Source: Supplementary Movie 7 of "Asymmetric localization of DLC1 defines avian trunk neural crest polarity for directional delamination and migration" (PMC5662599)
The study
The authors ask how trunk neural crest cells of the chick embryo acquire front-back polarity as they leave the neural tube. They image the activity of the small GTPase RHOA with a single-chain FRET biosensor and alter DLC1, a protein that switches RHOA off.

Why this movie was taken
It is the vector control for cells overexpressing DLC1 or a dominant-negative DLC1. The neural tube was electroporated, explanted onto fibronectin and cultured near beads coated with the chemoattractant SDF-1. One cell is shown, in a single panel. Colour is the FRET/CFP ratio, a readout of RHOA activity, not the amount of protein; no colour key is visible in the frames seen, but warm colours presumably mean higher activity. Confocal images, 38 s apart, for 1862 s (about 31 min). The bar is unlabelled; the matching figure gives 50 µm. Labels in the last frame mark 'Back', 'Front' and 'SDF-1 direction'; it appears to repeat the first image, so playback may not be one continuous sequence.

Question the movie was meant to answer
How is RHOA activity distributed in a control cell over time, and how do the cell's shape and position change relative to the SDF-1 source?

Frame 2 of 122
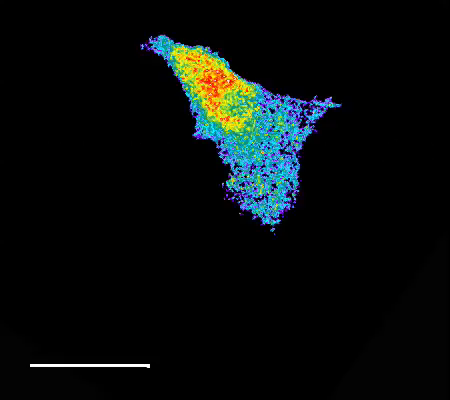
A trunk neural crest cell that has left the explanted neural tube crawls by pulling on fibronectin through integrins. In migrating cells generally, Rac-driven actin assembly extends the front, while GTP-loaded RHOA activates ROCK and myosin II to contract the body and release the rear. RHOA can also act in protrusions, so its distribution has to be measured. Guanine-exchange factors switch RHOA on, and GAPs such as DLC1 switch it off. SDF-1, normally sensed through CXCR4, could orient this balance. This vector-control cell keeps its own DLC1, so it shows the baseline against which altered DLC1 is judged.

The cell is already asymmetric. Its compact, tapering body has a high FRET ratio, presumably high RHOA activity, while the broad, thin sheet on the other side, drawn into several pointed corners, has a low one. This fits a contractile rear and a spreading front, though one still image cannot show the direction of travel. The high zone fills the cell body, probably including the region around the nucleus, and spares the narrow tip of the tail, so RHOA activity is not simply highest at the rearmost edge. The thin sheet's speckled, gappy ratio suggests weak biosensor signal, so fine differences there are unreliable.

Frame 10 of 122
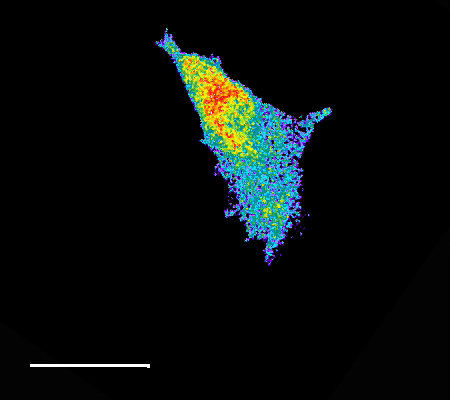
The cell is now visibly crawling, which supports the earlier reading of the thin sheet as its front. The sheet pushes its leading end forward by roughly 12-15 µm, probably by Rac-driven actin assembly with new adhesions to fibronectin. The cell body and its high-RHOA zone follow by about half that distance, so the cell elongates.

Behind, the tail narrows and its tip shifts only a little toward the body, as expected if ROCK-myosin contraction pulls against adhesions that have not fully let go. The side protrusion thins into a stalk and shortens slightly, so the cell is probably concentrating its spreading on one leading end.

The high-RHOA zone keeps its place in the body as the cell moves, so the polarity is stable. The front is not RHOA-silent, though: a modest raised-ratio patch appears near the leading end and persists. It may be RHOA acting in the protrusion, but weak signal there keeps this tentative.

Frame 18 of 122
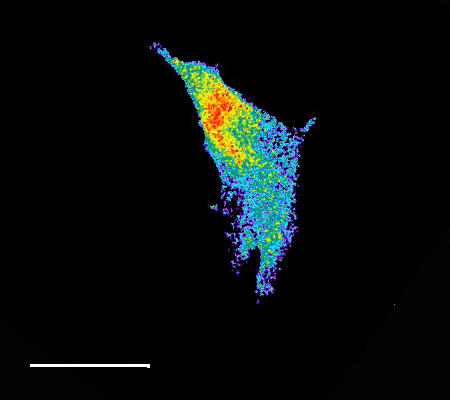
The cell keeps crawling with the same polarity while its tail stays anchored. Its leading end advances another 12-15 µm and splits into two lobes with a cleft between them, the longer one leading. Actin assembly and adhesion are probably continuing at both lobes while the membrane between lags, though the weakest parts of the thin sheet may be dropping below detection. The side protrusion retracts by several micrometres, which supports the idea that spreading is being concentrated at one end.

The body and its high-RHOA zone move forward by roughly half as much as the front. The tail tip hardly follows, so the tail is drawn into a longer, thinner strand. The ratio falls at the tail base, leaving peak RHOA activity in the body, where ROCK-myosin could pull against the still-attached rear. A lower-ratio area beside this peak may be the nucleus, but nothing marks it. The modest raised patch moves forward with the leading end, making RHOA activity in the protrusion more plausible.

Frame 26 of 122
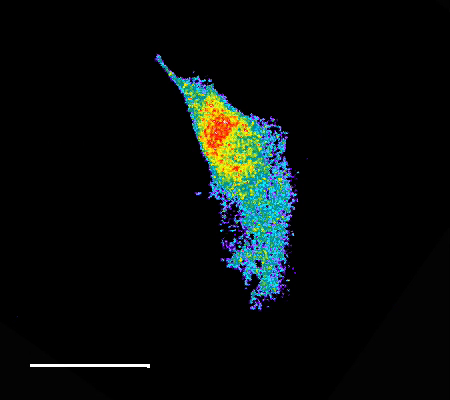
The crawl shifts from extending the front to bringing up the rear. The leading end gains only about 5-6 µm, against 12-15 µm in each earlier stretch, while the cell body and its high-RHOA zone advance about 7-8 µm and the tail tip about 5 µm, so the cell stops lengthening and stays near 114 µm. The tail's grip is now giving way at least partly, as expected if RHOA-ROCK-myosin contraction in the body is overcoming rear adhesions. The tail tip still lags the body, and the tail is now a thin strand.

The side protrusion steadily withdraws its spike, by about 7 µm, until that corner is blunt, probably as its last adhesions detach, leaving one main leading direction. At the front, the shorter lobe broadens and the cleft partly closes, bridged for a few images into a small enclosed gap before opening again, so membrane between the lobes may be starting to fill in.

Peak RHOA activity stays in the rear half of the body and keeps about the same size and strength, while the tail base falls a little further. The rear is therefore brought up without an obvious rise in RHOA activity. The raised patch near the leading end is now less distinct, which weakens the case for sustained RHOA activity there.

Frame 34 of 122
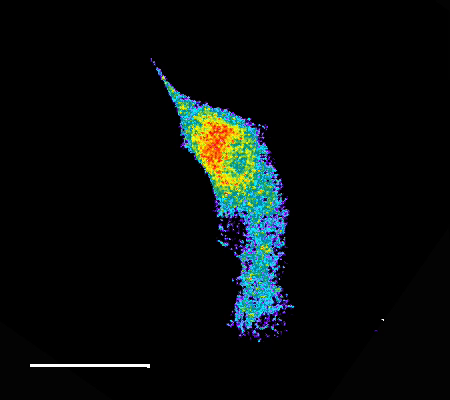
The cell returns to front extension while its rear stays held, so it lengthens by about 10 µm. The leading end advances roughly 13 µm and the body about 6 µm, but the tail tip gains only 2-3 µm and then stalls as the tail thins further. The partial release seen earlier was therefore not full detachment; advance and rear release are probably out of step, with some adhesions still resisting ROCK-myosin pull.

The two front lobes join. The cleft becomes an enclosed gap and then disappears, leaving one leading process with a slightly flared end, probably as actin-driven spreading fills the space. The remaining side corner also draws in, further concentrating protrusion at one end.

Peak RHOA activity stays in the rear half of the body, behind and beside an increasingly distinct oval of lower ratio. That oval could be the nucleus, though it is unmarked. Small raised spots in the leading process shift from moment to moment, so they do not establish a stable front RHOA zone.

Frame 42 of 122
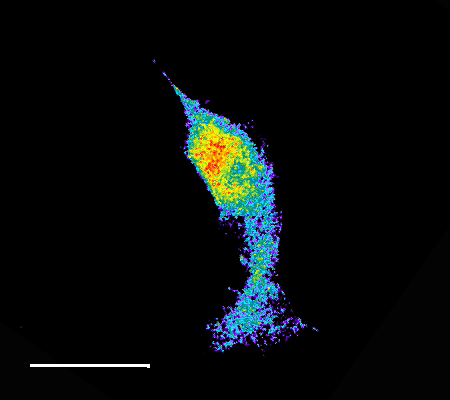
The cell changes how it explores its front: the leading process spreads sideways more than it lengthens, probably as Rac-driven actin assembly builds a wider thin sheet. The end fans from about 28 to 45 µm across, first toward the flank with the old side corner and later toward the opposite flank, while its foremost edge gains only about 5 µm. Behind the fan the process narrows to a neck roughly 10 µm wide, as expected if both corners grip fibronectin and tension draws the membrane between fan and body inward. The last remnant of the side corner has nearly gone.

The body and its high-RHOA zone move up about 4-5 µm, but the tail tip barely follows. The tail strand now appears broken into dots, more likely thinning below detection than severing.

RHOA polarity holds, although the peak in the rear of the body looks slightly weaker. Modest raised patches appear in the neck and fan base but shift, and the spreading margins stay low.

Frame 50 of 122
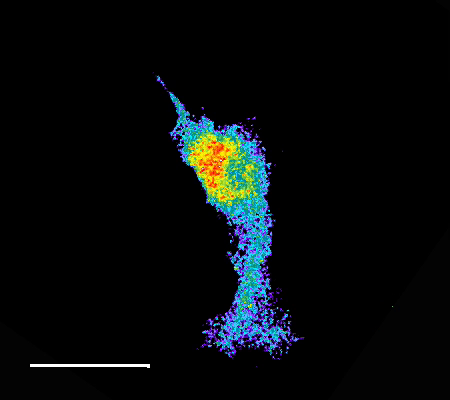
The cell catches up at the rear while its fan-shaped front gains only about 2-3 µm. The body's trailing margin comes forward some 5-7 µm and turns from a taper into a blunt, ragged edge. The tail tip then follows by about 6 µm, mostly late in the interval. That order suggests ROCK-myosin tension built up until some tail adhesions slipped, although the thin tail is still attached. It again appears as a nearly continuous strand, which supports the earlier view that it had not severed.

The fan stays about 40-45 µm wide but becomes shallower as its neck lengthens behind it. Its corners send out thin spikes that withdraw within a few frames, and a shallow notch opens between two lobes. The front is probably testing adhesion sites more than advancing.

Peak RHOA activity remains in the rear half of the body, beside the low-ratio oval. The slight weakening noted earlier persists: the highest-ratio zone stays about a fifth smaller than at 20 min, with its ratio only marginally lower. RHOA activity may have eased slightly, but the whole cell's ratio also drifts down a little, so bleaching or a change in cell thickness could explain it. Rear movement again comes without a visible surge in RHOA activity.

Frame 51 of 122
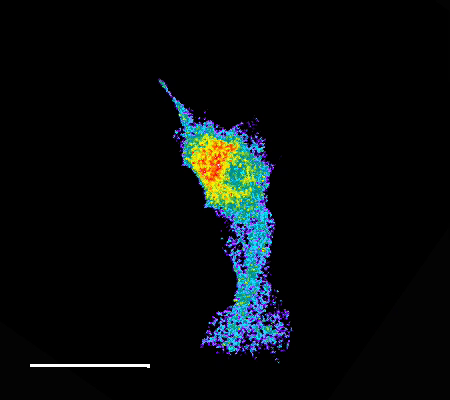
The cell continues to bring up its rear while the front stays in place, within what is probably a single imaging step. The tail tip slips another 2 µm or so toward the body, extending the late release noted before, and the strand remains attached. This fits ROCK-myosin tension still drawing in a rear whose adhesions are yielding gradually, although so small a step could partly be the faint tip dropping below detection.

The leading fan makes no net advance. One corner withdraws its thin spike by about 5 µm, and the shallow notch between the two lobes largely fills, leaving a straighter edge. Protrusions are therefore still turning over without gaining ground, probably because local actin assembly is balanced by retraction.

Peak RHOA activity stays in the rear half of the body, curving around the low-ratio oval. The scattered higher spots in the neck change position again and remain within flicker, so they add no evidence for a stable front RHOA zone.

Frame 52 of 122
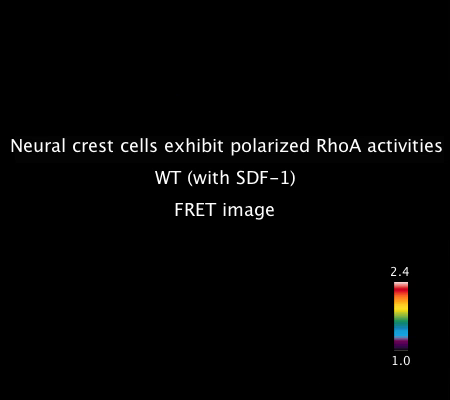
The cell is not shown here, so nothing can be said about its movement between these frames. The 50 images through the previous frame match 1862 s at 38 s steps, so the recorded crawl has probably ended and what follows may be a replay.

The title card supplies the missing key, a FRET ratio scale from 1.0 to 2.4, and confirms that the rear half of the body has the higher RHOA activity. Read by eye, the peak there in the last image is about 1.9-2.2, while most of the neck and fan lie near 1.2-1.6, as does the low-ratio oval. The polarity is therefore a graded difference, not RHOA on behind and off in front; a ratio is also not a direct fraction of active RHOA, and the thin front remains noisy.

The card's "polarized" and "with SDF-1" state the authors' interpretation and condition, not the bead's direction, so whether this crawl was chemotactic remains open.

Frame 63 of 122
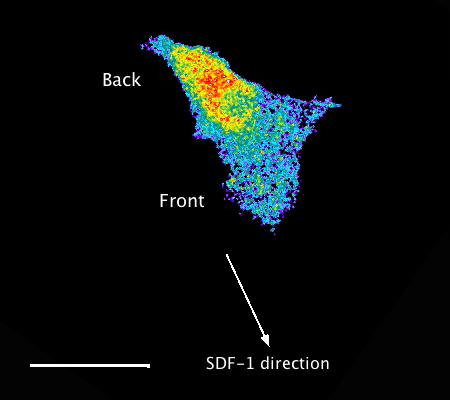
The cell is back in the compact shape with which it began its crawl, so this is a labelled repeat of the opening image, not a reversal of movement.

The labels supply the missing bead direction. The thin sheet named as the front faces SDF-1, and the cell's long axis lies within roughly 10-15° of the arrow. The crawl already described therefore ran broadly toward SDF-1, and the side corner it withdrew pointed well away from that direction. This fits SDF-1 signalling, probably through CXCR4, stabilising the protrusion nearest the source. Because polarity was already set, outward persistence from the explant could also explain it, and one cell without an SDF-1-free comparison cannot decide.

RHOA activity peaks near 2.0-2.2 about 30 µm ahead of the tail tip, with most of the front near 1.2-1.5. "Back" thus means the rear body, where ROCK-myosin could pull on the tail, not its low-ratio tip.

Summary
A migrating neural crest cell couples protrusion at one end, probably driven by Rac and actin, to contraction behind, where GTP-loaded RHOA can activate ROCK and myosin. This control cell was polarized from the start: RHOA activity was high in the rear body and lower in the thin front. During 0-10 min the front extended and split into two lobes. At about 10-15 min the front slowed, and the body and tail caught up while the side protrusion withdrew. At 15-20 min the front extended again and its lobes joined; at 20-25 min it fanned sideways behind a narrow neck. At 25-31 min the fan stalled while the trailing body margin and then the tail tip came forward, with the tail still attached. Overall, the front advanced about 50-55 µm, the high-RHOA zone about 33 µm and the tail tip about 16 µm, so the cell lengthened from about 95 to 120 µm. The later labelled image repeats the start, and the same images are then replayed.

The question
Partly answered. RHOA activity stayed graded in this cell, peaking in the rear half of the body (ratio about 2.1) and remaining lower in the front (about 1.3-1.4) and tail strand (frames 2, 18, 42 and 51). The peak zone shrank slightly after about 20 min, which bleaching could explain. Raised patches at the front were modest and lasted minutes. The cell lengthened, lost its side protrusion and ended with a fan, neck and thin tail. Frame 63 shows that its front faced SDF-1. Its body moved toward that side at about 1 µm/min, roughly 25° off the arrow.

One already polarized cell cannot show that SDF-1 set the polarity, or that RHOA or DLC1 caused it. The same paper's Movie 1, whose card names no SDF-1, shows a crawling cell with a similar rear-body peak, so this pattern may not need the beads. In Xenopus cranial crest, Sdf1 did not initially polarize cells, and it stabilised protrusions only slightly in single cells (PMC2913244). The DLC1 cell of Movie 8, on the same ratio scale, is nearly flat (about 1.45-1.6) and moves much less, so this cell's gradient is not simply a product of the display. The dominant-negative cell of Movie 9 uses a scale up to 7.2, so its colours cannot be compared directly.

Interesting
1. The RHOA peak lies beside a low-ratio oval, well ahead of the tail tip: about 33 µm at first, up to nearly 50 µm as the tail was drawn out, and about 41 µm after it slipped. The oval may be the nucleus (Movie 1's cell has a clearer one beside its peak), and contraction could be organised around it rather than at the rear edge. The peak's position is clear; the interpretation is uncertain, since thickness or weak signal could bias ratios. Nuclear and myosin markers plus a RHOA-insensitive control sensor would test it.

2. Front and rear advance out of step. Tension may build until tail adhesions yield, yet the RHOA peak shows no obvious surge before rear movement and is slightly smaller during the last one. I am moderately confident of the alternation, from one cell. Paxillin imaging, traction microscopy and ROCK inhibition could test the mechanism.

3. The front's net path veers roughly 35° from the arrow, although the cell's axis ends within about 10° of it. SDF-1 may bias orientation more tightly than path, or the bead may be near enough for its bearing to change. Confidence is low. Tracking many cells with mapped beads, with and without CXCR4 inhibition, would test this.

